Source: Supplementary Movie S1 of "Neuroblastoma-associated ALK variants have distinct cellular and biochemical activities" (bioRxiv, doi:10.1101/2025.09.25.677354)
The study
The authors express wild-type ALK, a receptor tyrosine kinase, or the neuroblastoma-associated variants F1174L and R1275Q in neural crest cells, and examine cell behaviour and ALK's biochemical interactions.

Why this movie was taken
It is part of the cell migration assay. Neural plate borders next to somites 18-21 were dissected from E9.5 mouse embryos and cultured on fibronectin. After 24 h the explants were transfected, then filmed. Four panels, left to right: eGFP control, ALK-WT-eGFP, ALK-F1174L-eGFP, ALK-R1275Q-eGFP. Grey is phase contrast, showing all cells; green marks transfected cells carrying eGFP or eGFP-tagged ALK. The neural plate border lies to the left, outside the cell-free area seen on the right at the start. Thin coloured lines, where present, are probably example manual tracks of green cells. PhaseFocus imaging, one frame every 20 min for 24 h; the printed clock runs from 00:00 to 24:00 (h:min). A scale bar is drawn, but its length is not given.

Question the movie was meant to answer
Does expressing wild-type or variant ALK affect how trunk neural crest cells move, in speed or direction, compared with the eGFP control?

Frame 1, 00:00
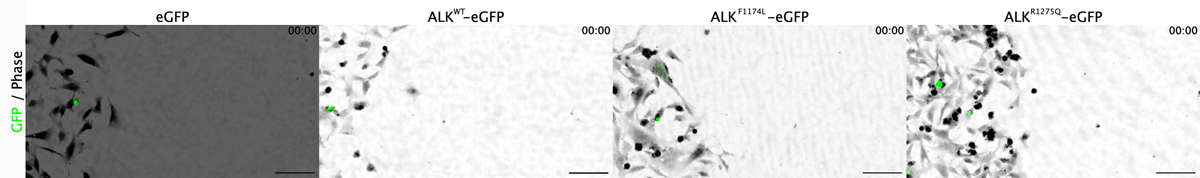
Trunk neural crest cells leave the neural plate border by epithelial-to-mesenchymal transition. On fibronectin they crawl using integrin adhesions and actin-driven protrusions. In other neural crest cultures, repulsion on contact and crowding behind the front bias movement toward open space. Here the explants have had a day to release cells, and elongated and stellate cells with tapering processes now form a loose front in all four cultures. The fibronectin ahead is almost empty, and the close-up of the control's open area shows no spread cell.

ALK is a receptor tyrosine kinase whose signalling can reach the MAPK, PI3K and STAT pathways. F1174L and R1275Q lie in its kinase domain and are known to raise activity without normal ligand control. The experiment asks whether this extra signalling alters crest cell speed or direction.

Only a few cells per culture carry eGFP or tagged ALK, so unlabelled neighbours serve as an internal comparison. Those labelled cells sit within or behind the front. The starting populations differ: the R1275Q culture is crowded and, like the F1174L one, contains many compact, rounded cells, which may be dividing, dying or stressed by transfection. Since most are unlabelled, they cannot be attributed to ALK, and unequal density could itself affect dispersal.

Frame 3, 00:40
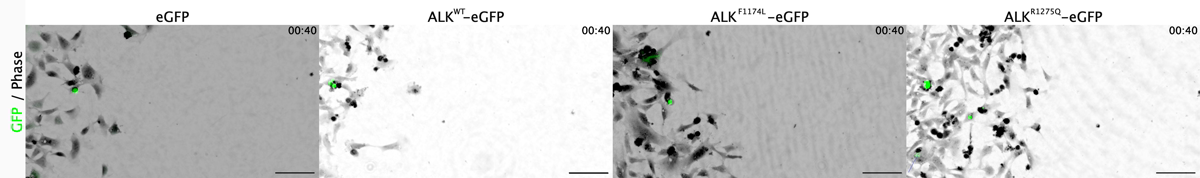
The crest cells are already crawling, but over 40 min they mostly change shape and trade positions, and the front gains little ground. Unlabelled cells do the exploring. One at the control's edge moves slightly outward and then compacts, one in the ALK-WT culture stretches into a long two-ended cell, and slim cells reach past the F1174L and R1275Q fronts. This fits cycles of actin-driven protrusion, adhesion to fibronectin and rear retraction. A lone cell ahead of the WT front rounds up, then regains a ragged outline, probably respreading.

Labelled cells show no shared outward drift. The control cell hovers near its start, the compact F1174L cell moves a short way along and toward the front, and the brightest R1275Q cell slips slightly backward. The broad F1174L cell loses its spread shape as compact, dark cells gather around it; retraction, crowding or stress could explain this. These few short paths cannot yet separate an ALK effect from ordinary wandering.

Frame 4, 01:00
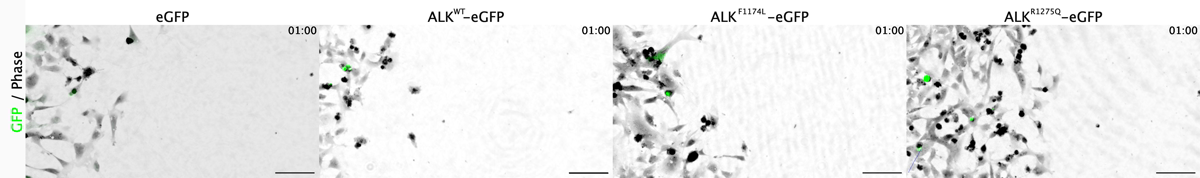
The cells at the front are now running through the crawling cycle, with the clearest examples still unlabelled. Beyond the F1174L front, one slim cell shifts its body outward and leaves a long, thin, beaded tail, as expected when the front grips fibronectin while the rear is slow to release. Its flat neighbour ends up farther out but more compact. In the ALK-WT culture, the two-ended cell appears to have pulled in toward its outer end, probably turning stretch into a forward step. At the control's edge, a cell that had compacted is elongated again.

Four compact cells now touch near the F1174L front, and a large granular cell behind them draws in; adhesion, stress or entry into division are possible. Overall contrast also changed, so darkness alone says little.

Among labelled cells, the ALK-WT cell makes the largest move, partly outward, while the others barely shift. One step by one cell does not show an ALK effect.

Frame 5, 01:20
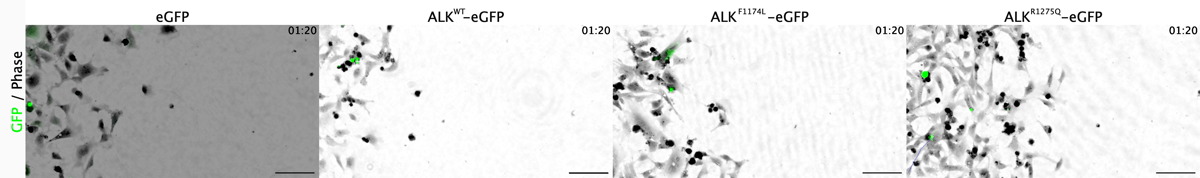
The crest cells keep cycling between spread and compact states, and the fronts gain little ground. The lone cell ahead of the ALK-WT front and the formerly two-ended one below it are now compact, so that stretch has ended in retraction, with little outward progress. Near the F1174L front, the clustered compact cells shift outward together and their grouping loosens, which suggests weak, changeable contacts rather than a fixed aggregate.

In the control, a dense cell with a thin skirt on its outer side and a smaller round body now sit on fibronectin that was bare 20 min ago. Crawling that far would be unusually fast for crest cells, so the larger cell probably drifted in and is starting to attach, while the smaller body may be debris. The control's overall darkening is an imaging change.

The clearest labelled step belongs to the R1275Q cell on the drawn track, which moves outward and along the margin from deep in the explant. The ALK-WT labelled cell steps outward again and the broad F1174L cell's signal shifts toward the front, while the brightest, rounded R1275Q cell stays nearly in place. The control's earlier labelled cell can no longer be identified, so this interval offers no matched comparison.

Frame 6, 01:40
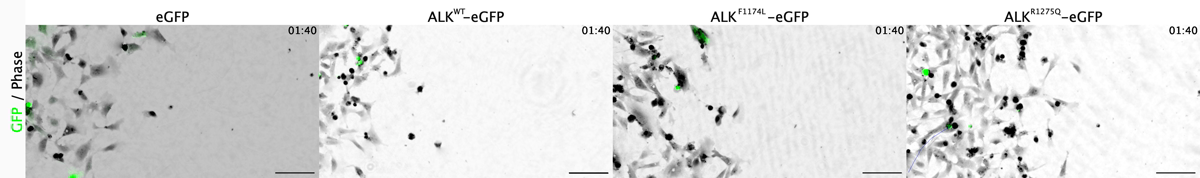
The crest cells still move mainly as individuals, with no advancing sheet. In the control, the dense cell ahead of the front has probably shifted along the margin rather than farther out, and it now has a short taper on its inner side. The taper fits the start of attachment, but a jump this large in 20 min suggests it may still be only loosely held. The small body beside it barely moves.

Beyond the ALK-WT front, the two compact cells hold position while a third, tapered cell appears just outside the lower one. It could have drifted in, crawled there or come from a division, but no division is visible. Near the F1174L front, the loosened cluster spreads outward, and its outermost cell elongates.

A broad, strongly labelled F1174L cell now lies farther out and along the front. If it is the earlier broad cell, it made the largest labelled move so far, but a newcomer is equally possible. The tracked R1275Q cell also takes a long outward step, about half a scale bar, through crowded neighbours. The ALK-WT cell shifts only slightly and the brightest, rounded R1275Q cell almost not at all. Cells of one construct therefore already differ as much as the constructs do, and no variant effect is established.

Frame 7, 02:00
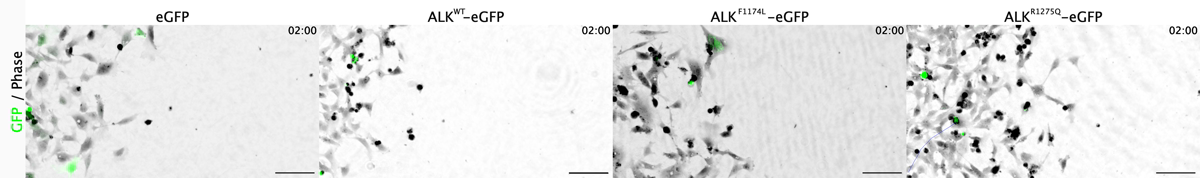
The crest cells at the control edge are extending and turning, while the dense cell ahead of them is failing to establish itself. A slender unlabelled cell pushes outward on fibronectin with a long taper in front and a small knot at its rear, as expected when protrusion leads and the tail releases late. A neighbour at the edge reorients, and a thin sheet, probably its lamella, spreads beside it. The dense cell loses its taper and compacts after a short shift, weakening my suggestion that it was attaching.

Beyond the ALK-WT front, the third cell has probably moved back against the lower compact cell, since two now touch there. At the R1275Q front, an unlabelled cell becomes stellate, sending several thin processes toward open space and neighbours.

Both front F1174L labelled cells step outward, and the broad one now has pointed protrusions. The tracked R1275Q cell also continues outward by a shorter step, although it is surrounded by neighbours, while the brightest R1275Q cell barely moves and the ALK-WT cell slips slightly back. The F1174L steps may reflect variant activity, but their position at the open edge could explain them equally well.

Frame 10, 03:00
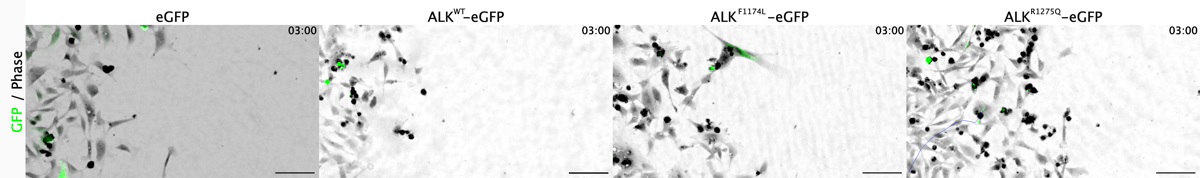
The F1174L-expressing cell at the open edge has polarised: its broad body narrows and moves outward behind a pale, widening lamella that leads onto bare fibronectin. The second labelled cell closes in behind it, with dark compact neighbours gathering at its rear, so contact or traction may couple them.

Outward movement is not unique to F1174L. The R1275Q cell on the drawn track moves steadily outward, and a labelled control cell travels a similar distance, outward and along the explant, although dark bodies around it suggest stress or clumping. The ALK-WT cell slips back.

In the control, a spread unlabelled cell rounds up and then becomes two-lobed beside a flat cell. This could be a division, but a blebbing cell or two touching rounded cells would look the same, so it does not yet show what the compact cells are. The slender edge cell stalls, still tethered at its inner knot, while a neighbour stretches into a spindle. The dense cell ahead disappears as a spread cell appears nearby and later elongates, so my earlier reading that it was failing to attach may be wrong.

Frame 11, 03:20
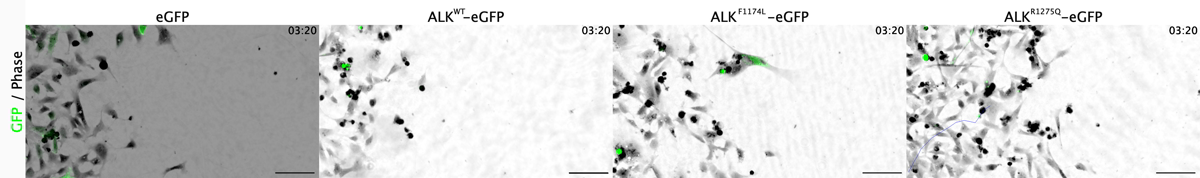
The crest cells at the control edge are repolarising, and neighbours now head opposite ways. The slender cell draws its body back toward the explant, spreading a broad lamella on its inner side while only a thin fibre still ties it to the dark body at its outer end. I read that outer taper as its front; it now behaves as a tail. The smaller spread cell below steps outward instead, with a compact body and a long thin fibre stretched behind, as expected when traction at the front outpaces release of rear adhesions. The two-lobed control body is again a single dark sphere against a flat cell, which speaks against a completed division there.

The F1174L cell at the open edge keeps going outward behind its lamella and trails a long fibre. The second labelled cell and dark neighbours follow close behind, which strengthens the idea that contact or traction couples them. The ALK-WT cell shifts only slightly and the brightest R1275Q cell barely moves. F1174L leads here, but unlabelled control cells make the same kind of step, so ALK activity need not be the cause.

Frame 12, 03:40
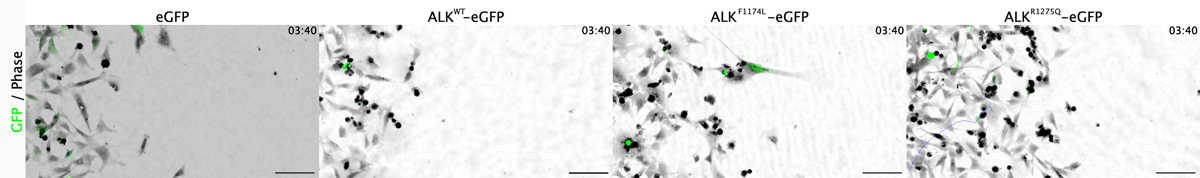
The control crest cells now show how adhesion release drives movement. The slender cell has let go of its outer fibre and travelled far along the margin behind a broad, fan-shaped lamella, with dark knots gathered at its rear. Stored tension probably helped once the tail detached, although the lamella supplies the direction. The cell below has also lost its long fibre and steps farther outward, while a neighbour at the explant edge draws out into a thin spindle.

A labelled control cell shortens and moves outward with a faint lamella ahead. Another labelled cell is now elongated, with dark bodies clustered over a neighbour instead; if it is the same cell, this weakens my suggestion that it was stressed.

The F1174L leader's lamella narrows into a long outward process as its body advances modestly, and its labelled follower nearly stalls. The ALK-WT cell stays put and the brightest R1275Q cell shifts slightly outward, so no variant-specific behaviour is established.

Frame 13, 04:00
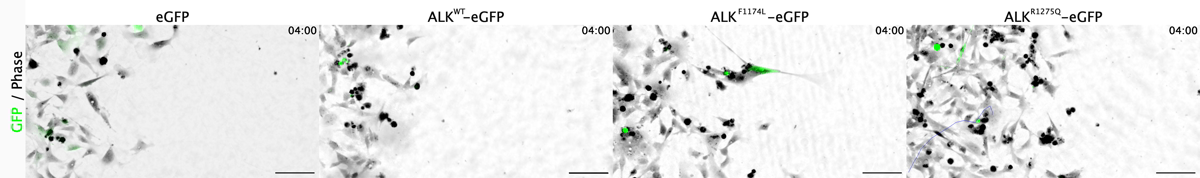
An outlying control cell switches from a compact crawl along the margin to spreading toward bare fibronectin. Its dense spindle becomes a paler, flatter body with a pointed outward process, while its centre hardly gains ground. It has probably re-formed its leading protrusion, with new adhesions yet to pull the body forward; part of the paling is an imaging change. The lower outlying cell is no longer in view and may have left the field.

The F1174L leader keeps its polarity: its body edges outward and its long front process stays extended, with dark neighbours strung out behind. Such persistence fits stable front adhesions, but this remains one cell at an open edge. Beyond the ALK-WT front, stretched unlabelled cells draw back into compact bodies.

The ALK-WT labelled cell moves slightly inward. The bright, rounded R1275Q cell shifts a little. The second signal near it belongs to a separate, very slender labelled cell stretched along the margin, already faintly visible 20 min ago and now brighter in its thicker part, so it is not a division product. The outward-moving labelled control cell can no longer be matched, so variants still cannot be compared.

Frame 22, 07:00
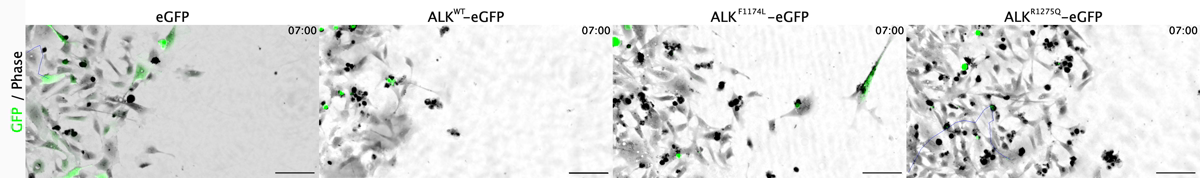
The crest cells now gain real ground, and the F1174L leader does so by breaking free. It stays tethered to a long, beaded rear fibre until 05:40; by 06:00 the fibre is gone and the cell has moved well outward, so rear release was probably limiting it. It also changes front: the process it had held out ahead is left behind as a thin trailing fibre, and a new lamella at another corner pulls the cell into a long spindle along the margin. Lone cells here therefore do not simply hold an outward course. Its follower separates and keeps moving outward with its own lamella, which argues against my idea that contact or traction coupled them; its label sits in one small body, so the crawling cell beneath may itself be unlabelled.

A labelled control cell crosses from inside the explant to the front over about the same distance as that follower, and the ALK-WT signal drifts outward after 04:40. The tracked R1275Q cell stalls until about 05:20, then slides along the margin by more than a scale bar without gaining much outward ground, and the brightest, rounded R1275Q cell drifts outward. An unlabelled dark clump beyond that front moves outward as a unit, perhaps rounded cells or debris carried by a crawling cell. F1174L still leads, but dispersal clearly does not require it.

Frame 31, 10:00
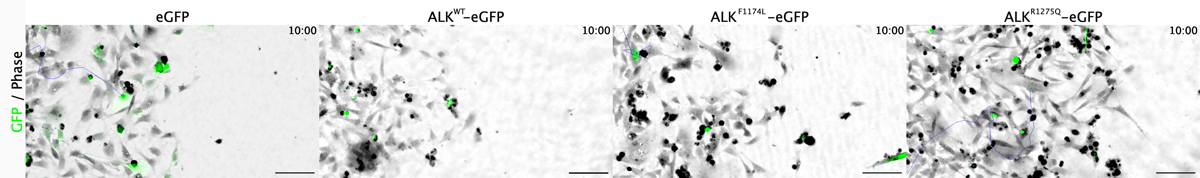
The crest cells keep dispersing, and persistence now separates individuals more than constructs do. The tracked control cell crosses outward through its neighbours with few turns, and the ALK-WT signal, held in a cluster of rounded bodies on a crawling cell, covers a somewhat shorter distance, mostly in one quick step before 08:00. The F1174L leader rounds up by 07:20, respreads by 08:00, then slides along the margin and partly out of view. Its former follower collapses into a dark body by 09:00, spreads an outward lamella by 09:40 and is rounded again at 10:00. Repeated spreading and collapse, from weak adhesion or stress, stalls its outward run. A tracked F1174L cell deep in the explant steps outward, back inward and outward again, as crowding could cause. The tracked R1275Q cell gains outward ground until about 08:00, then curls back along the margin. The brightest R1275Q cell keeps drifting outward but stays spherical among dark bodies, so neighbours may be carrying it.

In the ALK-WT culture, a broad, flat patch contracts into a dense mass, probably a cohesive island pulling off fibronectin, and separate crest cells occupy the area it leaves. A lone unlabelled control cell also crawls out, then compacts, so outward runs and collapse both occur without introduced ALK.

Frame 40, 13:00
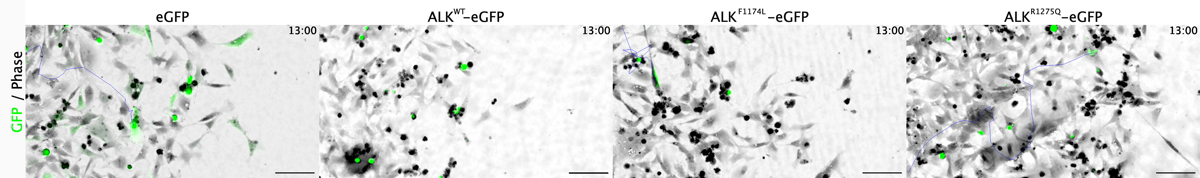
The crest cells keep dispersing, and individuals switch between wandering and directed runs. The tracked R1275Q cell turns outward and runs almost straight from about 11:20 to 12:40 before slowing, so its earlier looping was a phase, not a fixed trait of the variant. Its signal is patchy over a broad, pale body, perhaps partly receptor in vesicles. Another R1275Q cell spreads very broadly near the front at 10:20–10:40, then leaves the field, while the brightest, rounded one keeps drifting outward.

The F1174L follower recovers: it elongates outward by 10:20, then turns along the margin behind a lamella and is at the field's edge by 11:20, so its collapse was reversible and it was not dying or dividing. The leader leaves the field. The tracked F1174L cell deep in the explant makes a tangled path until 11:00 and then stretches into a long spindle along the margin, its body hardly advancing; crowding may limit it.

Spread eGFP cells now lead the control front, one reaching the lone compact cell by 12:00 and continuing outward, while the tracked control cell slows among dark bodies. The labelled ALK-WT cells gain less ground than an unlabelled neighbour crawling ahead of them. Thus position and neighbours still compete with ALK as explanations.

In the R1275Q interior, flat areas thicken and darken from 12:00, perhaps contracting like the ALK-WT island.

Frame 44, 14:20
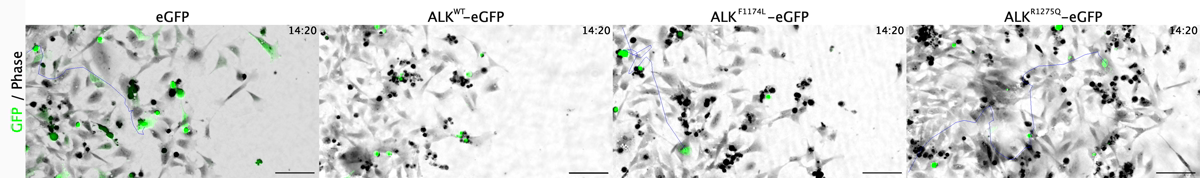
The F1174L crest cell deep in the explant breaks out of its wandering with one quick step, then slows. Its stretched spindle holds until 13:20. By 13:40 it has rounded up beyond its leading end, along the margin and slightly outward, and by 14:00 it is respreading and crawling on. Abrupt release of rear adhesions would explain the jump, which covers about a scale bar in 20 min. Its signal dims as it flattens, which probably reflects cell thickness more than ALK level.

Control cells split: the tracked one stalls among dark bodies and an outer eGFP cell collapses into a compact body, while another re-forms a broad lamella and keeps moving outward. The unlabelled ALK-WT leader backs toward the explant, and the tracked R1275Q cell only creeps outward. The dense ALK-WT mass becomes smaller and paler, and two rounded labelled bodies that lay on it at 13:00 lie beside it by 14:20. Loss of a few cells would fit, although focus or thickness could explain the paling. The R1275Q interior stays thickened. Bursts and stalls therefore occur with and without introduced ALK.

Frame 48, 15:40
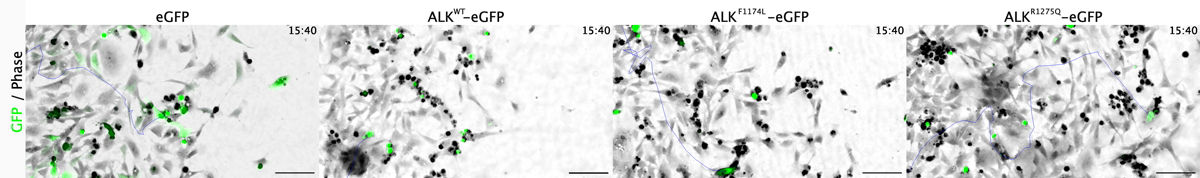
The labelled crest cells now move persistently in more than one culture, and dark rounded bodies in the way do not reliably stop them. The tracked R1275Q cell, only creeping before, turns along the margin while still gaining outward ground; it passes through a dark cluster, quickest around 15:20, so its slowdown was temporary. The tracked F1174L cell crawls outward and along the margin at a steadier pace, stretching from a flat body into a spindle, so it has kept polarity since its jump.

The tracked control cell resumes its outward run until 15:00, then stalls, elongated among labelled neighbours, while the leading eGFP cell narrows and then compacts. A dark clump riding on another control cell separates into round bodies by 14:40, which suggests loosely attached rounded cells or debris.

The ALK-WT mass darkens again, so its earlier paling probably reflected thickness or focus more than a large loss of cells. A labelled cell appears on it at 14:40 and crawls to its edge by 15:40, perhaps escaping it. Persistent movement still does not single out a variant.

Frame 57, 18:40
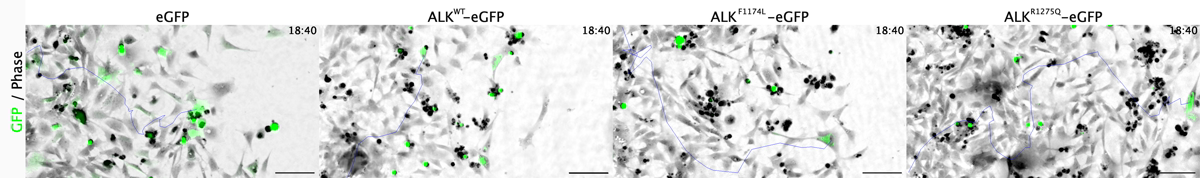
The tracked F1174L cell makes the longest labelled run of this interval. It turns away from its path along the margin and crawls outward, first as a stretched spindle at 17:20, then behind a fan-like lamella by 18:00, slowing at the end. A fine rear fibre stays anchored far behind it, so front polarity persists although the rear has not let go. Another, very bright F1174L cell enters from the far side by 16:20, is a rounded body in full view at 17:40, and has gone again by 18:20. It could be the departed leader, and it shows that cells beyond the front do not all keep moving away.

The ALK-WT cell does leave the dense mass, confirming that suspected escape. It steps outward until about 16:40, then turns mainly along the margin, slipping past rows of dark bodies. The tracked R1275Q cell stays broad and gains outward ground in uneven steps, while the control track inches outward with small turns among labelled neighbours. The leading eGFP cell, now rounded, slides back until 17:20 and then outward again; with dark bodies beside it, it may be carried by a neighbour.

The R1275Q interior remains thickened. A nearby clump of rounded bodies shifts and reorients while small pieces separate, as expected if crawling cells carry loosely attached bodies. F1174L leads here, but from one roomier path.

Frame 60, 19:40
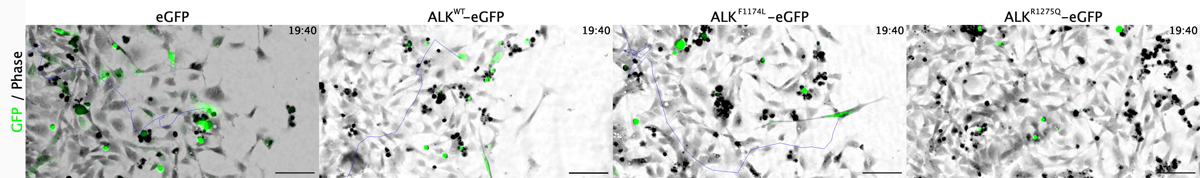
The thickened R1275Q interior first draws into taut, oblique dark bands by 19:20, then flattens into separate, spread cells by 19:40. A cohesive sheet probably bunched under tension and then tore, relaxed or lifted away, exposing the cells beneath; clearing this fast is unlikely to come from cell crawling alone. The ALK-WT mass stays dense.

The tracked F1174L cell turns along the margin, then abruptly becomes a very long spindle with its leading end outward. Its outer tip lengthens by 19:40 while the body barely follows and a long rear process persists, so protrusion outpaces rear release. Its label brightens as the body narrows, supporting the thickness explanation.

The tracked ALK-WT cell turns outward, and another labelled WT cell stretches along the margin, so neither behaviour requires F1174L. The control cell stalls, while the rounded leading eGFP body abruptly loses most of its signal; membrane rupture would release cytosolic eGFP, though focus loss is possible. The tracked R1275Q cell creeps outward until it leaves the field.

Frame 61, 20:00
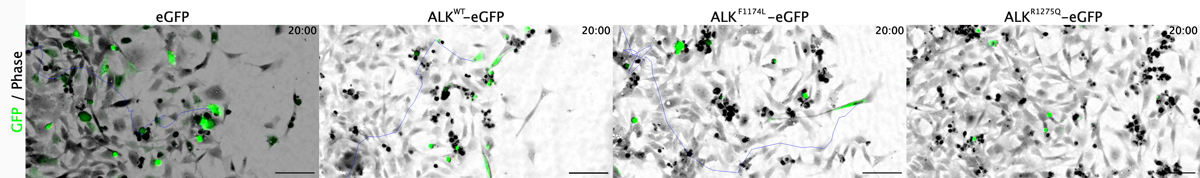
The F1174L spindle now resolves its stretch in favour of its outward tip: the body shifts outward into the extended front while a fine rear process still runs far back into the explant. Delayed release of rear adhesions lets the body advance only part of the way after its protrusion, the same cycle its earlier runs suggested.

Control cells reshape just as quickly. A labelled eGFP cell spreads into a thin, pointed lamella, and its rounded neighbour elongates and shifts along the margin, so rounding there was reversible. A slender eGFP cell below them shortens and turns, while a flat unlabelled cell probably draws in to become a dense spindle. That darkening exceeds the panel-wide contrast change and suggests thickening, as a cell does when it loosens its attachment or prepares to divide.

The tracked ALK-WT cell continues outward, and its labelled companion stays stretched along the margin. In the R1275Q interior the cells remain separate and spread, so the flattening was not momentary; labelled cells there shift little. Protrusion and retraction remain shared behaviours, not evidence for an ALK effect.

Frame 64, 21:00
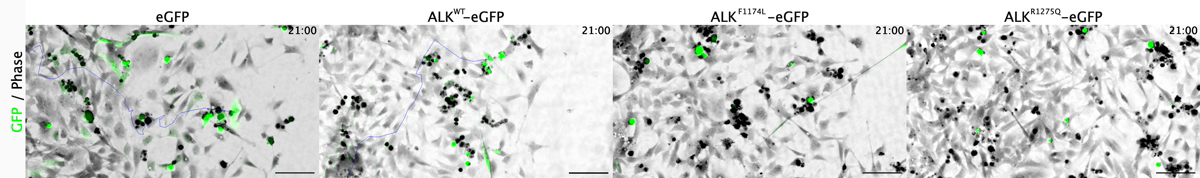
The F1174L crest cell runs outward and largely leaves the field by 21:00, its leading half advancing faster than its rear can release. A very fine labelled process still reaches far back into the explant, so the cell is probably pulling against lingering rear adhesions while its polarised front keeps leading.

In the control, the dense unlabelled spindle rounds up by 20:20, becomes two dark bodies side by side by 20:40 and is no longer a dense cell by 21:00. That sequence, complete within an hour, is the clearest sign here of mitotic rounding, division and respreading. A labelled eGFP cell nearer the explant draws out a long thin process, so extreme stretching does not require F1174L. The tracked control cell edges outward behind a fan-like lamella.

The tracked ALK-WT cell meets a labelled, elongated neighbour beside the dark bodies by 20:20, and by 21:00 the neighbour is rounded and the tracked cell has stalled and slipped slightly back. Crest cells elsewhere retract on contact (PMC5988567), so contact repulsion is one explanation. Most labelled R1275Q interior cells shift little. F1174L shows the most outward gain here, but again in a single cell.

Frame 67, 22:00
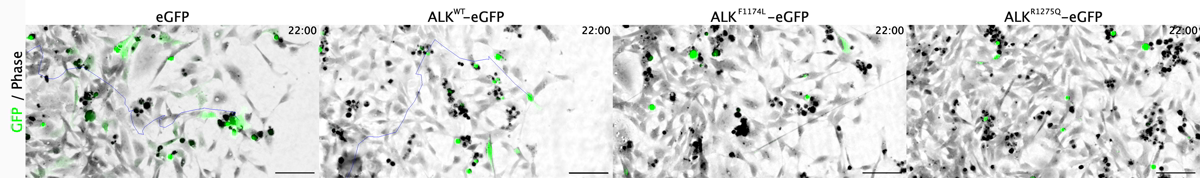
The tracked ALK-WT crest cell breaks its stall beside the dark bodies and becomes the outermost labelled cell of its culture. It first sends a fine process outward along the margin by 21:20. Its body follows as a spindle by 21:40 and is compact at the front by 22:00, while labelled rounded bodies stay behind. Protrusion, adhesion and then rear release would explain this order, so the slip back was only a pause. Its labelled companion stays elongated along the margin.

In the F1174L culture, the departed cell's fine fibre persists but fades, and by 22:00 lies at a shallower angle, probably dragged along the margin by its unseen owner. Another labelled cell enters the field and spreads into a fan.

The tracked control cell creeps outward with its dark bodies, while the long eGFP process nearer the explant retracts. The bright R1275Q cell steps inward and returns, and a nearby dark clump loosens over flatter cells, consistent with loosely attached bodies. The boldest run here belongs to wild-type ALK.

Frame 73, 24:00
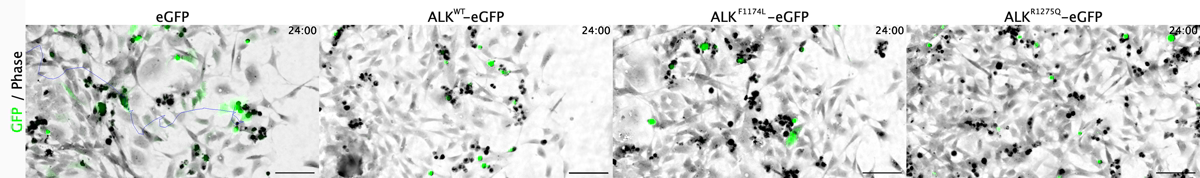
The F1174L crest cell that had left the field abandons its outward course and comes back along its own fibre; following that fibre makes it very probably the same cell. The inner tip of the supposed rear process gains a small, labelled foot by 22:40, while a labelled body reappears at the outer end. The body moves quickly inward until 23:00, then more slowly, and by 24:00 is broad and short beside dark clusters, with the long fibre gone. The old rear adhesion probably became a new front, with stored tension adding to the early speed as outer adhesions let go.

The tracked ALK-WT cell stretches and runs mainly along the margin, edging outward, until it leaves the field around 23:40. The control cell nearly stalls among its dark bodies, and the brightest R1275Q cell, still a sphere, creeps outward. F1174L therefore permits long runs without fixing their direction; these few paths do not establish a difference in speed or direction from control.

